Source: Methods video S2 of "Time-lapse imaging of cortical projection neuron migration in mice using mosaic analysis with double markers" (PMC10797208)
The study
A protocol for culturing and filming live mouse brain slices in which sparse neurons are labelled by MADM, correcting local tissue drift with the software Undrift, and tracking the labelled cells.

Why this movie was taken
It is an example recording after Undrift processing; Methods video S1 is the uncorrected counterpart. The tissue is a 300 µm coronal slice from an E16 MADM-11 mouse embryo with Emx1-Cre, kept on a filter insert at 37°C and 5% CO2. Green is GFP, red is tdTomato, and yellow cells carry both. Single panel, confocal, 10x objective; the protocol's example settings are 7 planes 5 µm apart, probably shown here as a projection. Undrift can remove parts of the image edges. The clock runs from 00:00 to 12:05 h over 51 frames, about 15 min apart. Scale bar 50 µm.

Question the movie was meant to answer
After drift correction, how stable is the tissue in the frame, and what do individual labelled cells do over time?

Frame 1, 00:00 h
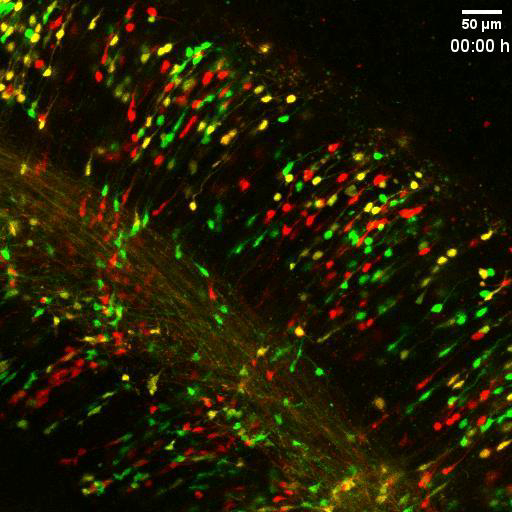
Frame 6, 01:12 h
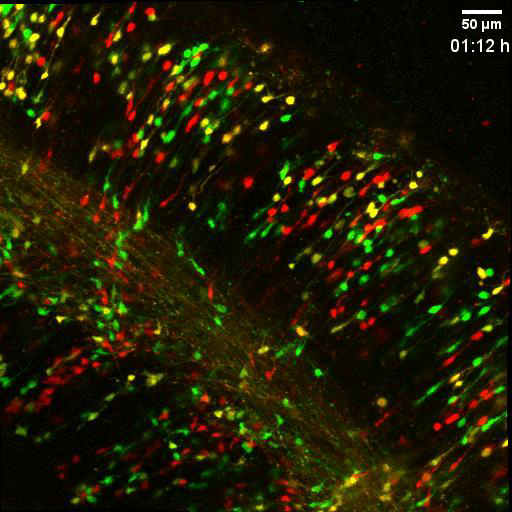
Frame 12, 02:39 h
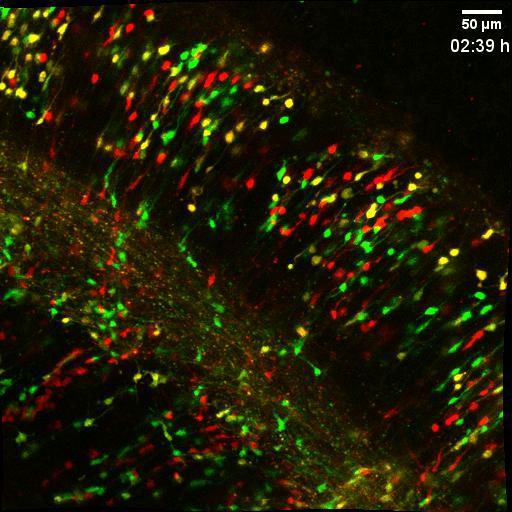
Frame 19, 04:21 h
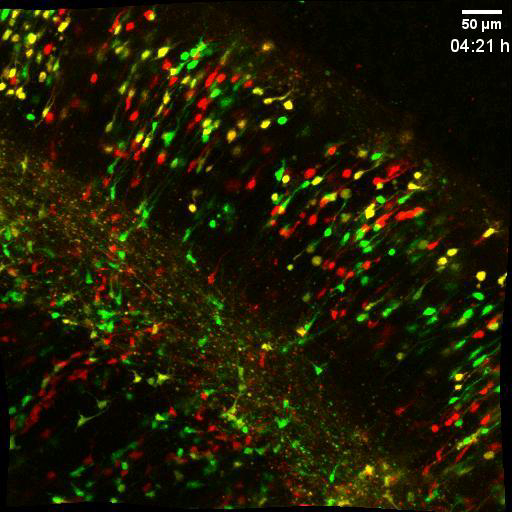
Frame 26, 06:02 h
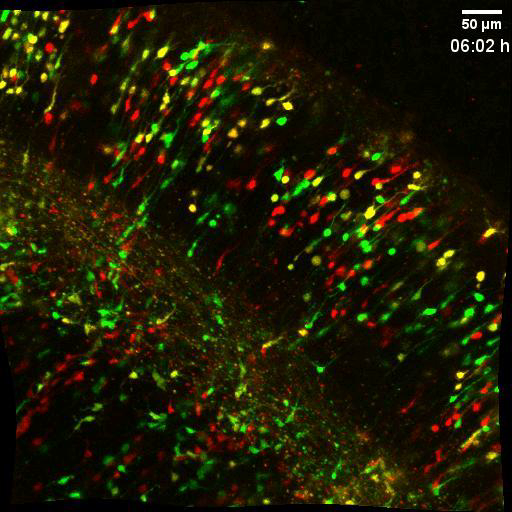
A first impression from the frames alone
A neuron's long process buckles into a loop and collapses, yet the soma stays bright and immobile for about 8 h before vanishing. Seen: at 00:00 this round soma carries, or lies against, a long thin wavy process pointing toward the pia. The process kinks from about 01:12 to 01:56, looks like a loop close to the soma at 02:39 and is gone as a process by 03:23. A dim round body then sits roughly 20 µm pia-ward of the soma until about 09:54 and is no longer obvious later. The soma does not travel, keeps its brightness to 11:36 and is absent at 12:05. Inference: the leading process lost its distal anchorage or tension, coiled back and left a swelling, and the stalled cell died much later. The notes recorded only the final disappearance. If right, loss of process attachment could come hours before death. The dim body might instead be an unrelated cell at another depth.

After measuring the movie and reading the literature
Stalled neuron loses its process, vanishes hours later
In a live embryonic mouse brain slice, one motionless neuron's long process kinked into a small loop and faded within about three hours, yet its cell body stayed bright for more than eight further hours before disappearing between two frames; nine other still bodies in the film also vanished abruptly, but none of them showed a loop.

What cannot be tested comes first: the movie is a projection with no death dye or membrane label, so death, rupture and whether the looped process belongs to the soma are inferred. I also did not count cells that lost a process and lived, so process loss as a predictor of death is untested.

The core of the observation is real, in one cell. A round double-labelled soma carries, in projection, a thin wavy process towards the pia. It kinks, shows a small loop in frames 8 to 14, and its distal signal falls from 26-34 grey levels to 8.5 by frame 15. The soma moves only 3.4 µm, keeps its brightness, and loses its whole signal between frames 49 and 50 while the 24 other blobs nearby do not. The uncorrected movie shows the same.

Two measurements go against the first reader's mechanism. The dim body said to be the collapsed coil is already there in frame 1, 18 µm from the soma; it brightens as the loop forms on it and vanishes alone between frames 44 and 45. And a faint distal line persists while the loop forms, so no release of the far end is seen. A strand joins soma and body until about frame 28, which goes against my preferred reading of a separate deeper cell; a swelling already on the process stays possible.

The ending is ordinary. Ten still bodies, these two included, vanish abruptly, and 10 of 10 were no dimmer shortly before than at the start, though the census was built to find sharp losses. One neuron in mmc4 faded over several frames instead. The beginning is not general: a loop is seen for 1 of the 10, and a process turning into a ball for one other. Thirty-eight yellow blobs that stayed put survived.

The fibre band turns from smooth to beaded at the same time: puncta rise from 61 to 170 by frame 16, half of it by frame 8. This suggests a shared early insult, but the rise is milder in mmc3 and absent in mmc4, so slicing as the cause is not shown.

The source protocol says dying cells show dimmer fluorescence, halted migration and fragmented processes; this one does not dim. Its figures show workflow only. Neurite loss hours before death is known in cultured cortical neurons, and retraction, rounding and disappearance are standard signs. What is left is one slice example with a long bright interval: a small caution about reading brightness as health.

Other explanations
A. First reader: distal release and recoil, the coil becomes the dim body. About 15%. For: the loop, the body brightening as the loop merges with it, and a strand to the soma for about 6 h. Against: body present in frame 1, which the reader listed as refuting; distal line persists while the loop forms. A mixed version is open: a varicosity already on this process took up the retracting length and later vanished as a sealed fragment.
B. The dim body is a separate deeper dying cell that the process overlies. About 60% for the body. For: present from frame 1, diffuse look, rounds up and vanishes alone 5 frames before the soma. Against: the strand, and its shift toward the process. Needs z-planes.
C. The process belongs to another cell. About 15%. It meets the soma pole in frames 1-7, but this is a projection.
D. Tissue shortening buckled the process. About 10%. Raw-movie tiles give +3.1 px at the soma and +2.7 px next to the process along its axis by frame 15; overlapping tiles make this a weak test. Against my reading: soma to nearby yellow fragment shortens from about 46 to 43 px in the raw movie by eye, though the fragment may move on its own.
E. Undrift, focus or splicing artefact. Under 3%.
F. Engulfment by an unlabelled phagocyte as the final step. About 20%; loss without fragments or displacement argues only mildly against it.

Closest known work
Nearest, opened at passages: PMC9864589, cultured embryonic cortical neurons with GFP, filmed every 15 min; Munc18-1 or syntaxin-1 loss gives neurites retracted one by one hours before death, whereas in camptothecin apoptosis all go directly before death. Same: neurite loss hours before loss of the soma. Differs: dissociated cells, defined insult, death scored. Left as new here: one slice example with a loop and a delay of about 8-9 h.
PMC9449453 (opened at passages): retraction, balling of the soma and disappearance as standard morphological signs of neuronal death. Same sequence; culture and glutamate.
PMC10939316 (opened at passages): parent study with E16 control-MADM movies of 725 min at 15 min, so possibly this recording (inference). The passages returned concern migration and Undrift; its movies and figures were not viewed.
PMC9494812 and PMC8534012 (search result only): axonal swelling and fragmentation after injury.
A search for neurite coiling found no match; search covers titles and abstracts of open papers only.

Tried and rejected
First minimal-path trace followed a neighbouring yellow fragment and was discarded; the repeat masks it, but its length ratio (1.03-1.12) cuts across the loop and is not used as a loop measure. Buckling by tissue shortening: not supported, weak test. Census: of 16 automatic hits in the main movie, 10 are kept; (121,153), (466,440), (358,231) and (333,194) are moving or overlapping cells. The two hits not viewed before were checked: green (256,159) is an elongated moving cell that rounds by frame 45 and drops to a faint remnant at 49, a possible eleventh loss but not a still body; the red hit (149,170) is a moving elongated piece and is not counted. In mmc3, 4 of 5 hits are false and 1 is an unresolved red blob; in mmc4, 1 of 2 is false. Of 26 yellow blobs lost in a looser tracking, most had moved; only the census events were checked by eye. Red/green ratio of body versus process (1.0-1.2 versus 0.9-1.6) is too noisy to assign ownership.

